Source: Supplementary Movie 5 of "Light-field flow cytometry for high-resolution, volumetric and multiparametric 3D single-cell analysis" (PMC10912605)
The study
The authors build an imaging flow cytometer on an epi-fluorescence microscope (100x, 1.45 NA oil objective). A microlens array splits the light so that one camera frame records several views of the same cells, from which a 3D volume can later be computed. Samples flow through a microfluidic chip, focused by faster sheath flows, under stroboscopic laser light.

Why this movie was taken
It shows light-field images, before 3D reconstruction, of blood cells from adult C57BL/6J mice, stained with wheat germ agglutinin (membrane label), fixed in PFA and suspended in PBS with EDTA. Cells were introduced at about 600 per second. The single fluorescence channel is shown in cyan; the dye's wavelength is not stated for this movie. Each frame holds three elemental images (upper left, upper right, lower centre), so one cell can appear three times; these are not separate cells. A companion movie shows wide-field images. The printed clock runs from 0.000 to 0.120 s; acquisition was at 200 frames per second, and some frames in the file are repeats. Scale bar 10 µm.

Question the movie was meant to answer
What do membrane-labelled blood cells look like in the light-field views as they flow past, and how do they differ in shape, brightness and position?

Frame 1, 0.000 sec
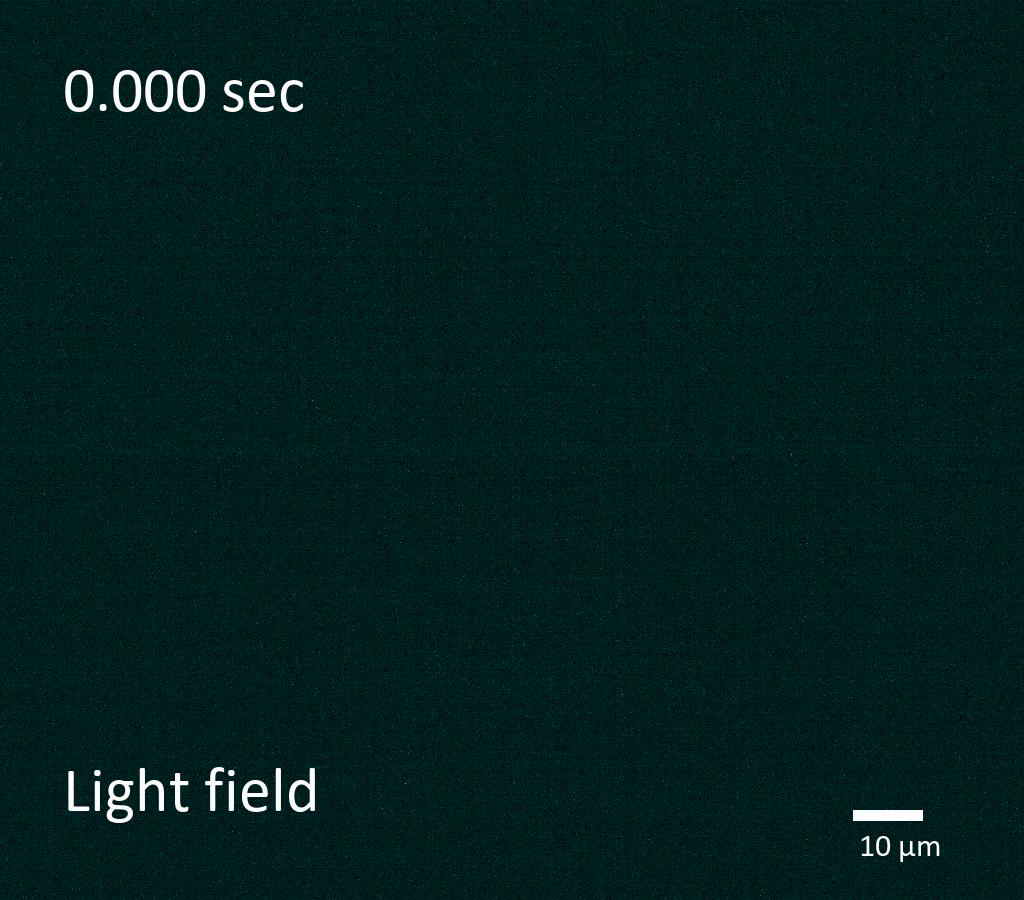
The system is mouse blood, a mixed suspension whose cells differ greatly in form. From other work, mouse erythrocytes are flexible biconcave discs about 5.5 µm across [PMC10891711] without a nucleus, built to carry oxygen through narrow capillaries. White cells are rounder, usually larger and nucleated, with a folded surface, and platelets are only about 1-2 µm. Wheat germ agglutinin binds sialic acid and N-acetylglucosamine on the cell membrane [PMC12489891], so it should outline each cell, with brightness reflecting accessible sugars, membrane area and how strongly the cell is lit. EDTA removes the calcium needed for clotting and much cell adhesion, and PFA has crosslinked the proteins. These cells are therefore no longer living: they can tumble and drift, but not crawl, activate or actively change shape. The experiment asks how their preserved shapes, labelling and depths appear from three angles, with depth shifting a cell's position between views.

At this moment no labelled cell is detected, as all three views hold only faint, even background. At 600 cells per second about three enter the device per 5 ms frame interval, so a chance gap is possible. However, the companion wide-field movie of the same kind of sample goes blank for exactly three frames at a time, about every 47 ms, so an unlit exposure is also possible and would look the same. The frame therefore cannot show whether the channel was empty, or how much unbound lectin the buffer holds.

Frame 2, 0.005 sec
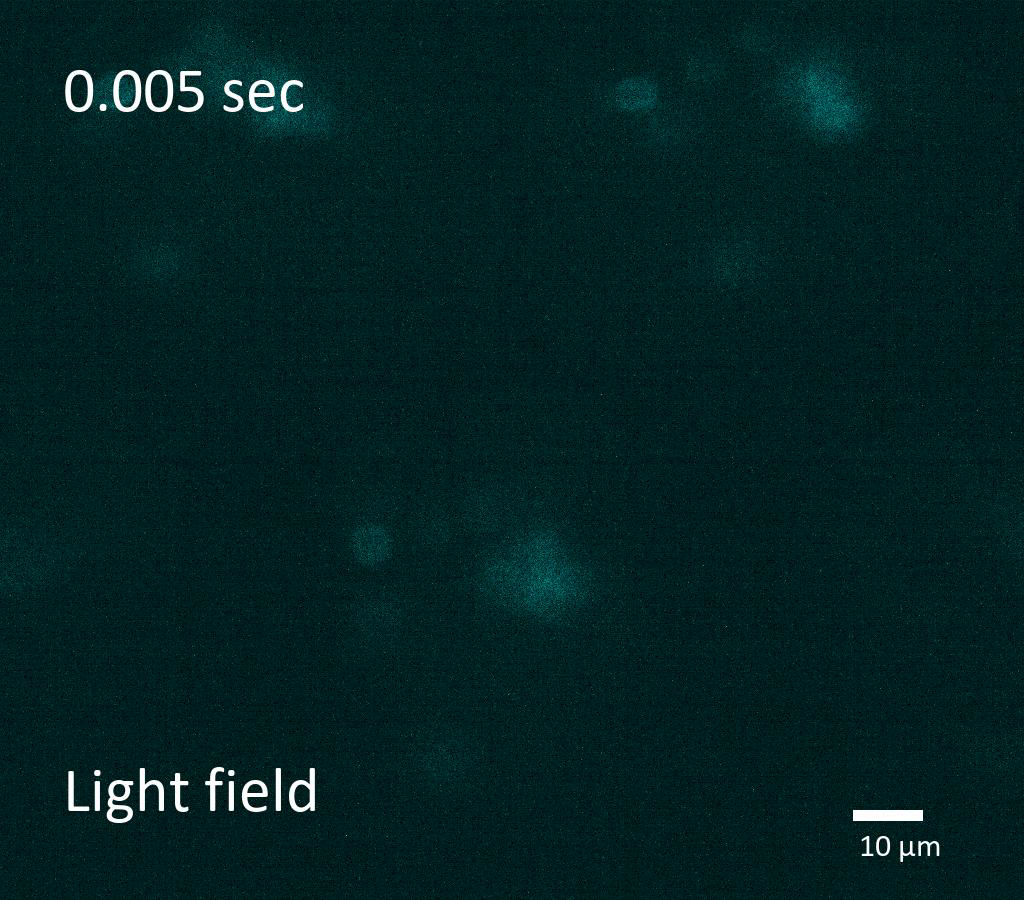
The first recorded cells are a loose group of fixed, WGA-labelled cells, visible 5 ms after the blank exposure. One compact cell, about 6 µm across, is round in the lower view but oval in the upper right. Its size suits a mouse erythrocyte. The change in outline probably reflects the viewing angle, since an oblique view stretches even a round cell, or its tilt, rather than deformation. No central dimple is resolved.

Beside it, a brighter, irregular source spreads over 12-15 µm, with a different outline in each view. Several overlapping or clumped cells would explain this best, though a defocused leukocyte is possible. WGA is multivalent and can crosslink cells despite EDTA.

A much fainter, blurred cell lies apart from them. The spacing between its views differs from that of the bright source, so these cells lie at different depths. Its dimness could therefore reflect defocus as much as sparse surface sugars.

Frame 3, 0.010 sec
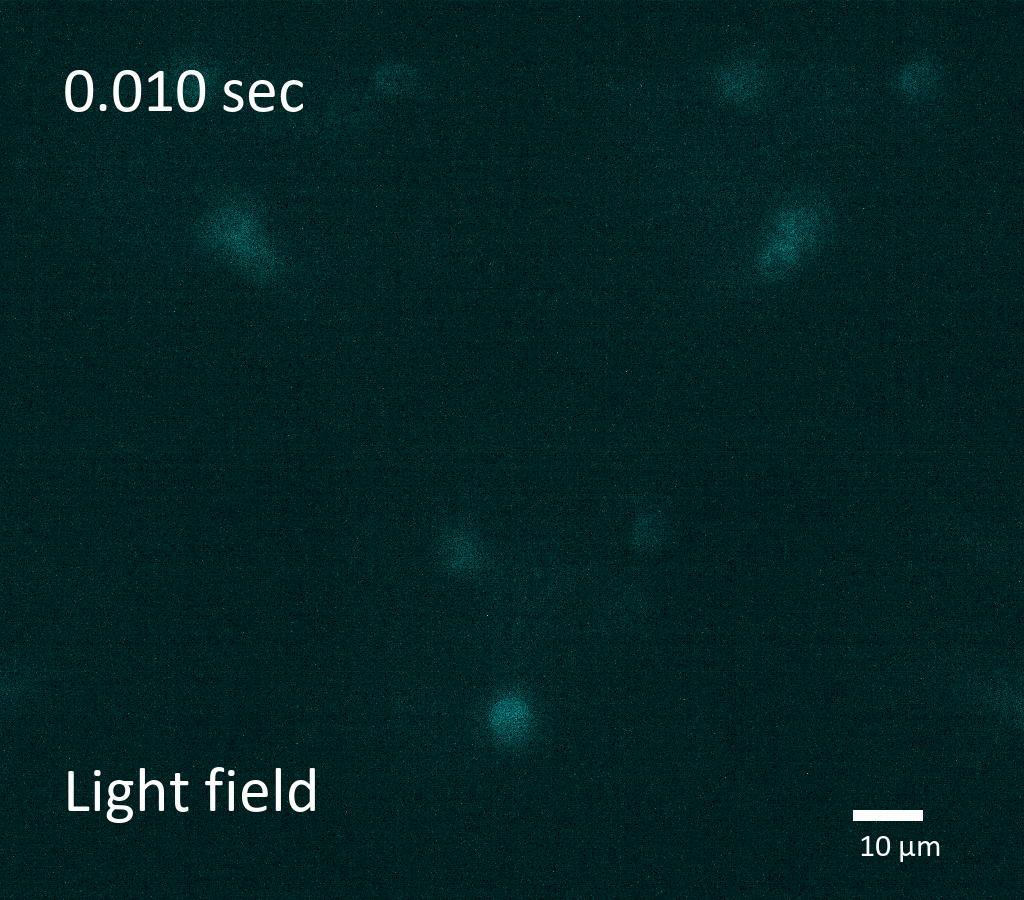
The flow has carried most of the earlier group out and brought in new fixed cells, but one cell can be followed. The compact cell of 0.005 s now lies about 39 µm downstream with nearly the same spacing between its views, which gives a flow speed near 8 mm/s. It is dimmer there, and since a fixed cell cannot lose label in 5 ms, this probably reflects weaker light toward the edge of the field. A cell crossing the roughly 50 µm visible zone can therefore appear in two frames.

The brightest source is compact in the lower view, with a core about 6 µm across and a soft halo. In the two upper views it stretches to roughly 10-13 µm, tilted in mirror-image directions, and one of these suggests two lobes. Two WGA-labelled cells at different depths would explain this, nearly superimposed from one angle and separated by parallax from the others. Overlapping labelled membranes would also explain its brightness. The cells may be stuck together or aligned by chance, and a single cell elongated in depth remains possible.

The followed cell and one other are roughly round, about 5-6 µm across, consistent with single erythrocytes. Their spacing between views differs, placing them at different depths, so their brightness cannot be compared directly as lectin binding.

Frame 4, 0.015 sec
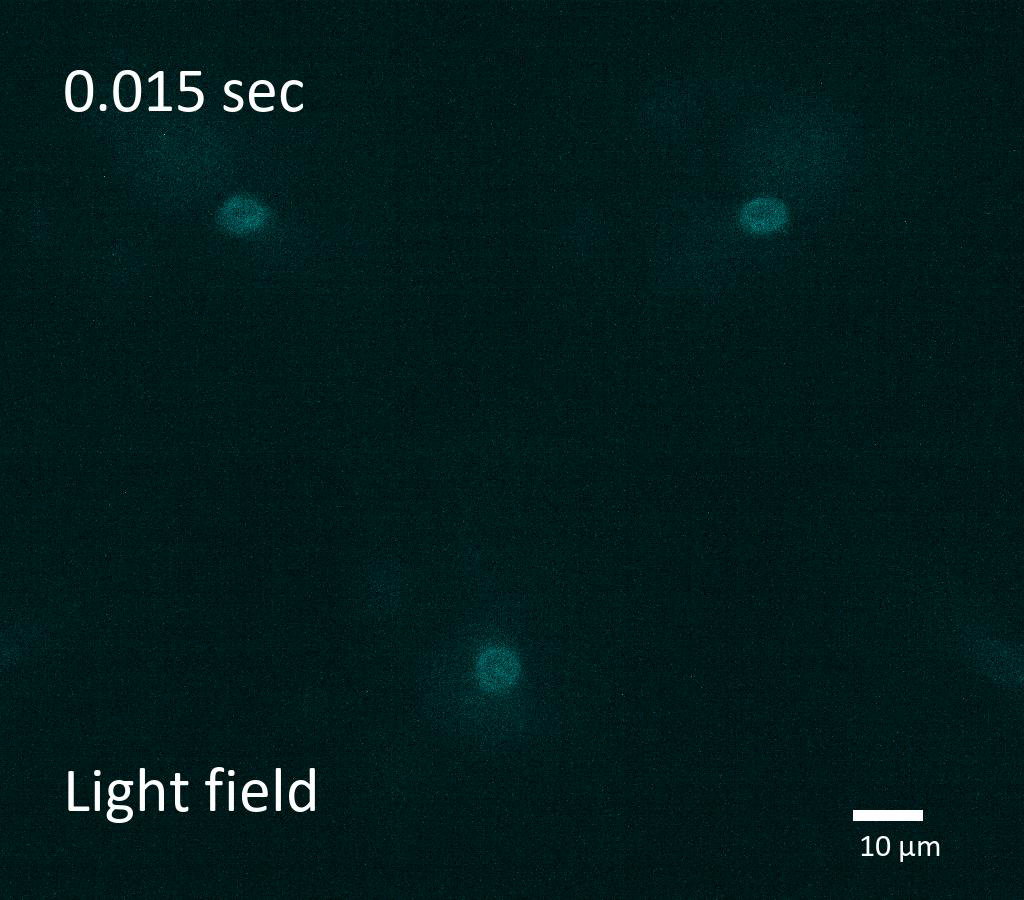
The flow has carried the clearly visible cells of 0.010 s onward, and the volume now holds one sharply defined, fixed cell. It is nearly round, 6.5-7 µm across, from the lower viewpoint, but about 7 by 5.5 µm in both upper views. A tilted disc would look this way, but so would a rounder cell stretched by the oblique views, so an erythrocyte is likely on size alone and a small lymphocyte cannot be excluded. WGA fills the outline without a clear rim or dimple, probably because signal from the near and far membranes overlaps.

Its crisp edges suggest it lies near focus. Its views are spaced much like those of the dim cell followed to the downstream edge at 0.010 s, placing the two at similar depths. That cell was in weaker light while this one sits mid-field, so their brightness difference does not show different lectin binding. At the upstream edge, a barely detectable cell with wider view spacing is entering.

A broad, faint glow shifts outward from the sharp cell in all three views. This parallax indicates labelled material at another depth, probably one or more strongly defocused cells rather than a surface coat. Flow focusing therefore still leaves cells spread in depth.

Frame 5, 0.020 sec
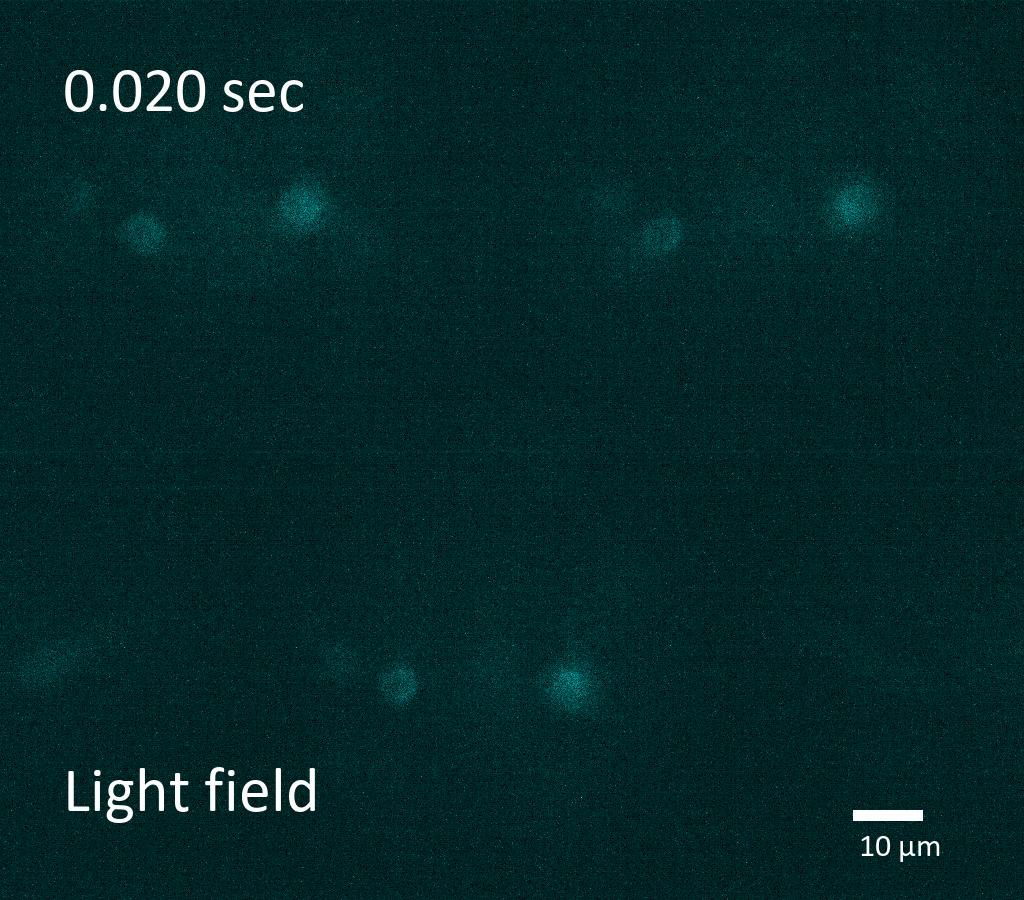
The flow has moved the lone cell out of view and brought three fixed cells forward. The brightest is the barely detectable cell that was entering at 0.015 s, now about 38 µm farther along and roughly ten times brighter. Fixed cells cannot gain label in 5 ms, so this shows that light is concentrated mid-field and that position along the channel strongly affects apparent WGA signal. Its core is roughly 7 µm across with a soft halo, and its views are spaced more widely than the others', placing it at another depth.

The middle cell is about 5-6 µm across, with fairly clear edges and a hint of a paler centre in one upper view. A single erythrocyte is likely, though noise limits the case for a dimple. Its views are spaced almost exactly like those of the sharp cell at 0.015 s, so the two lie at nearly the same depth.

The third cell is blurred, at an intermediate depth, and faintest because it is farthest upstream, where light is weakest. Allowing for position, the three differ less than twofold, so sparse label or a leukocyte need not be invoked.

The even rise in background probably reflects display scaling and makes direct comparisons with earlier frames unsafe.

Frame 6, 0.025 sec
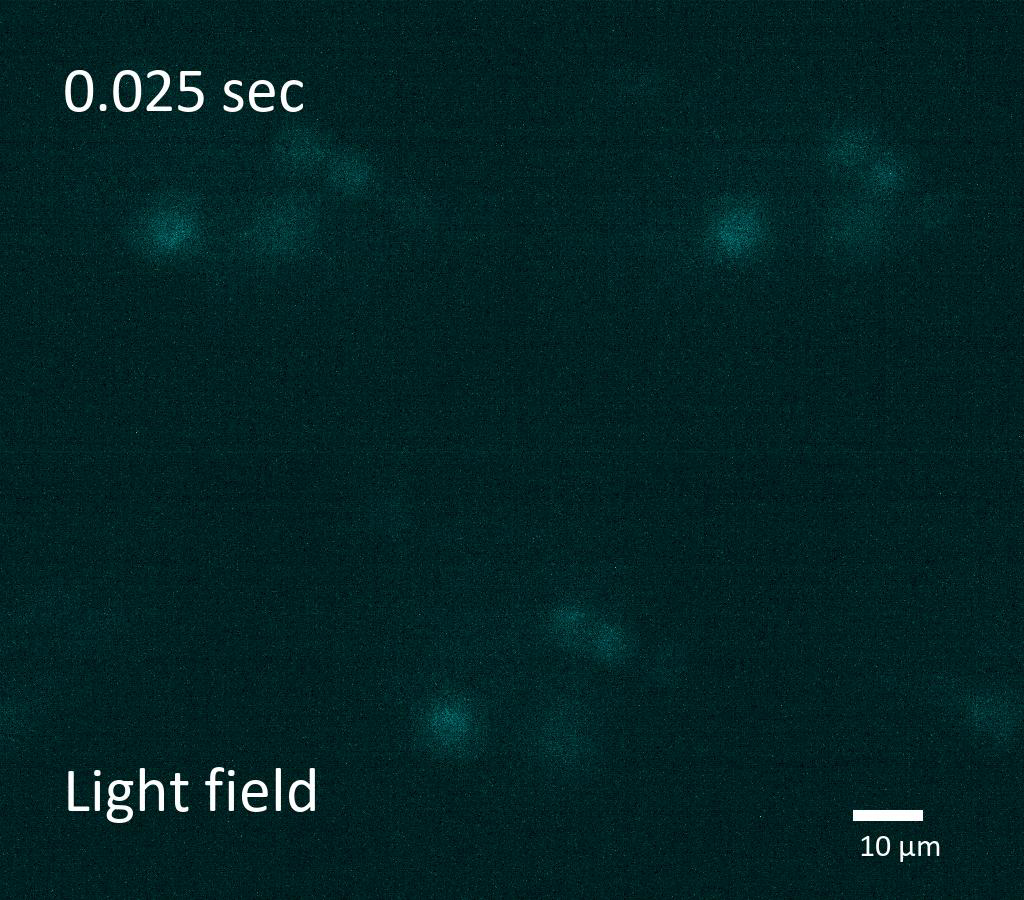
The flow has carried two of the previous three fixed cells about 38 µm farther. The middle cell is now a dim trace at the downstream edge, while the faint third cell has moved toward mid-field and become about three times brighter. This confirms that it was poorly lit rather than poorly labelled. The brightest cell has left, and new cells make this a crowded group.

The followed cell now has a neighbour at its side. The two remain distinct from all three angles, with centres about 6-8 µm apart. Their separation changes between views, so they lie at slightly different depths. Two erythrocytes are likely, perhaps crosslinked by multivalent WGA, though a chance encounter would look the same. Their views and those of the two other main cells are spaced more widely than the crisp erythrocyte-like cell's at 0.020 s, placing them on one side of its depth, which explains why no rim or dimple is resolved.

The brightest cell stays compact despite defocus. A dim, diffuse neighbour roughly 10 µm across lies at only a slightly different depth and in similar light, so neither explains the whole contrast. The bright cell probably carries more bound lectin or folded membrane, as a leukocyte might, but overlapping erythrocytes remain possible.

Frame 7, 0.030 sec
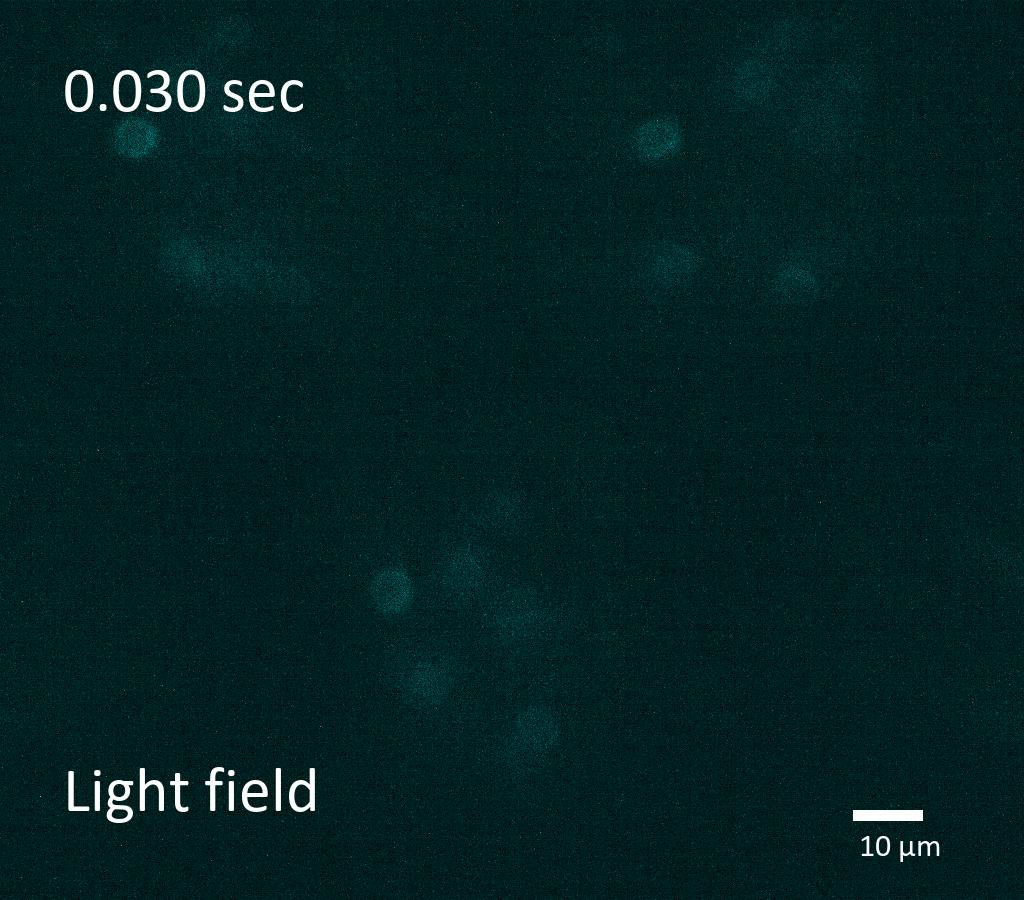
The flow has replaced the whole group with at least six fixed cells, the busiest sample so far, though random arrival could produce this without any change in the blood. All the clearly visible cells of 0.025 s were far enough along to leave within 5 ms. One crisp cell, about 6 µm across, is nearly round from one viewpoint and slightly oval from the others, an outline that suits an erythrocyte but is too small a change to show tilt. Its WGA signal is almost even, with at most a hint of a brighter edge. It appears dimmer than the defocused bright cell at 0.025 s, but it is still upstream of mid-field, where light is weaker, so this does not show that it carries less label.

The other cells are fainter and blurred. Some have views spaced more widely than the crisp cell's and at least one more narrowly, so they lie on both sides of its depth. An elongated smear in the upper left view separates into distinct cells from the other angles, which favours optical overlap over a true aggregate there.

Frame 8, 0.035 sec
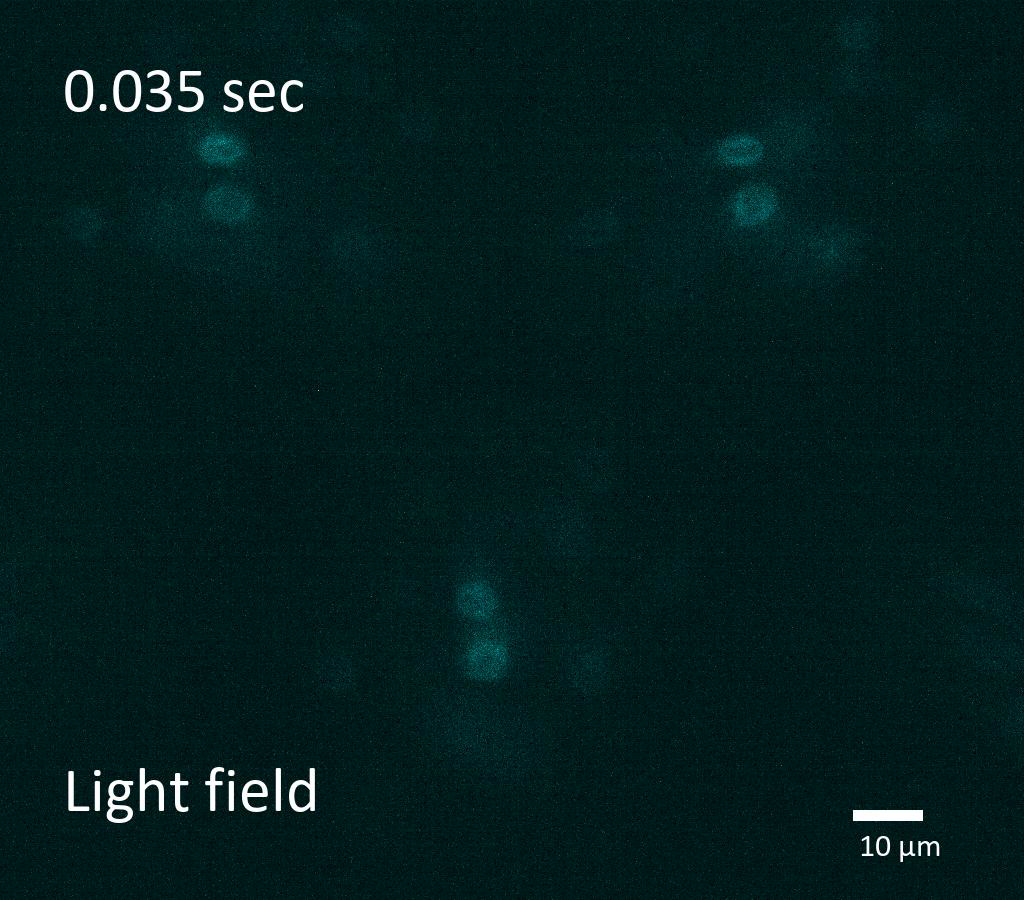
The flow has carried the crisp cell of 0.030 s about 39 µm on, leaving a faint trace at the downstream edge, and one newly arrived fixed cell shows the clearest WGA-labelled membrane rim so far. From both upper viewpoints this cell is a narrow oval, about 6.5 by 4.5 µm, with a bright edge around a paler interior. From the lower viewpoint it is nearly round, 5.5-6 µm across, and more evenly filled. Oblique views stretch round cells too, but this cell is narrower than its neighbour in both upper views, so a tilted erythrocyte disc probably contributes. Seen obliquely, its membrane runs along the line of sight at the edges, where lectin signal adds up, while the haemoglobin-filled interior should hold no label. The paler centre therefore need not be the dimple.

A rounder cell of about 6 µm travels 8-9 µm away, with a dark gap between them in the upper views. Their view spacings differ only slightly, so both lie near focus, and they look like neighbours rather than a crosslinked pair. Several fainter, blurred cells have different view spacings, so defocus probably explains much of their dimness. One faint cell upstream instead shares the near-focus depth, so weak light at the edge explains it better.

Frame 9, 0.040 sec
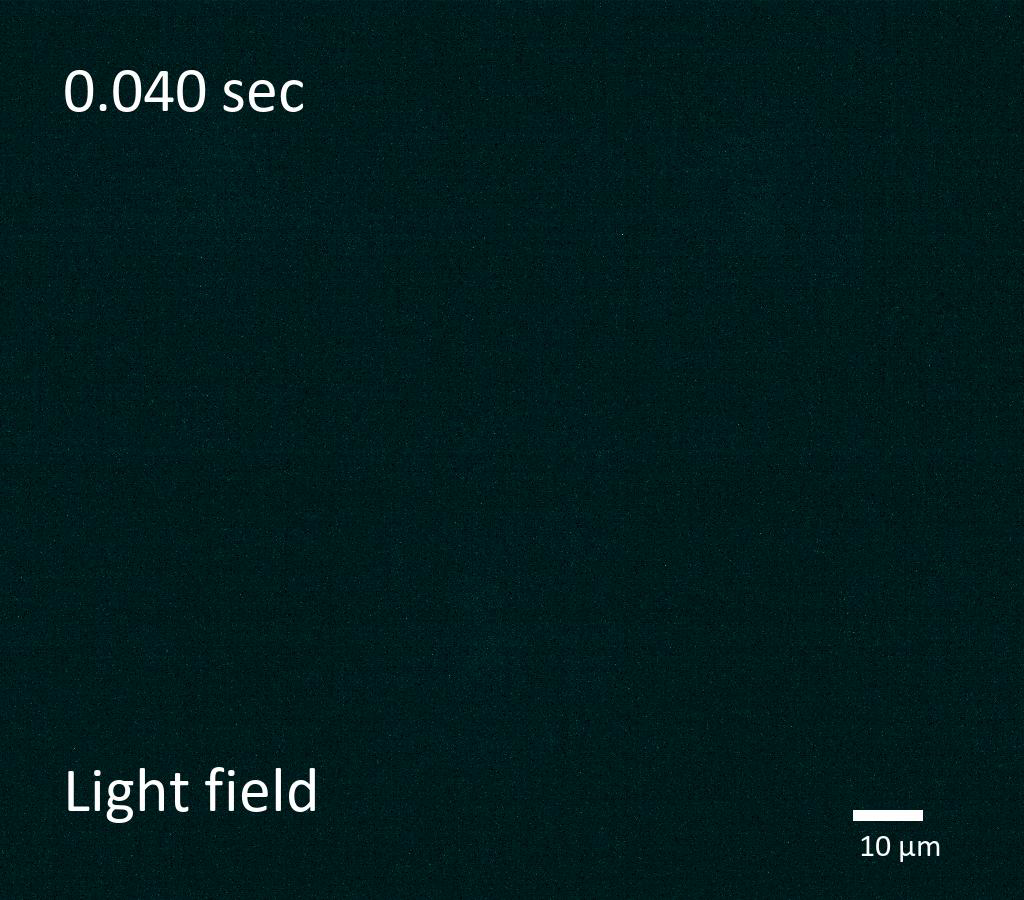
No labelled cell is recorded at 0.040 s, but this is probably an unlit exposure rather than an empty channel. At 0.035 s a faint near-focus cell lay upstream, and at the measured flow speed it should now be near mid-field and at least as bright; nothing appears there in any view. The broad glow of defocused cells has vanished too. The frame therefore says nothing about whether cells are arriving, leaving or sticking to the channel wall.

The barely perceptible haze repeats the 0.035 s pattern at about a tenth of its brightness and without any shift. Cells moving about 38 µm per frame could not leave that pattern, so it is probably residual camera signal rather than a defocused or sparsely labelled cell.

The drop from many cells to none within 5 ms is therefore not evidence of uneven delivery or of a change in the blood.

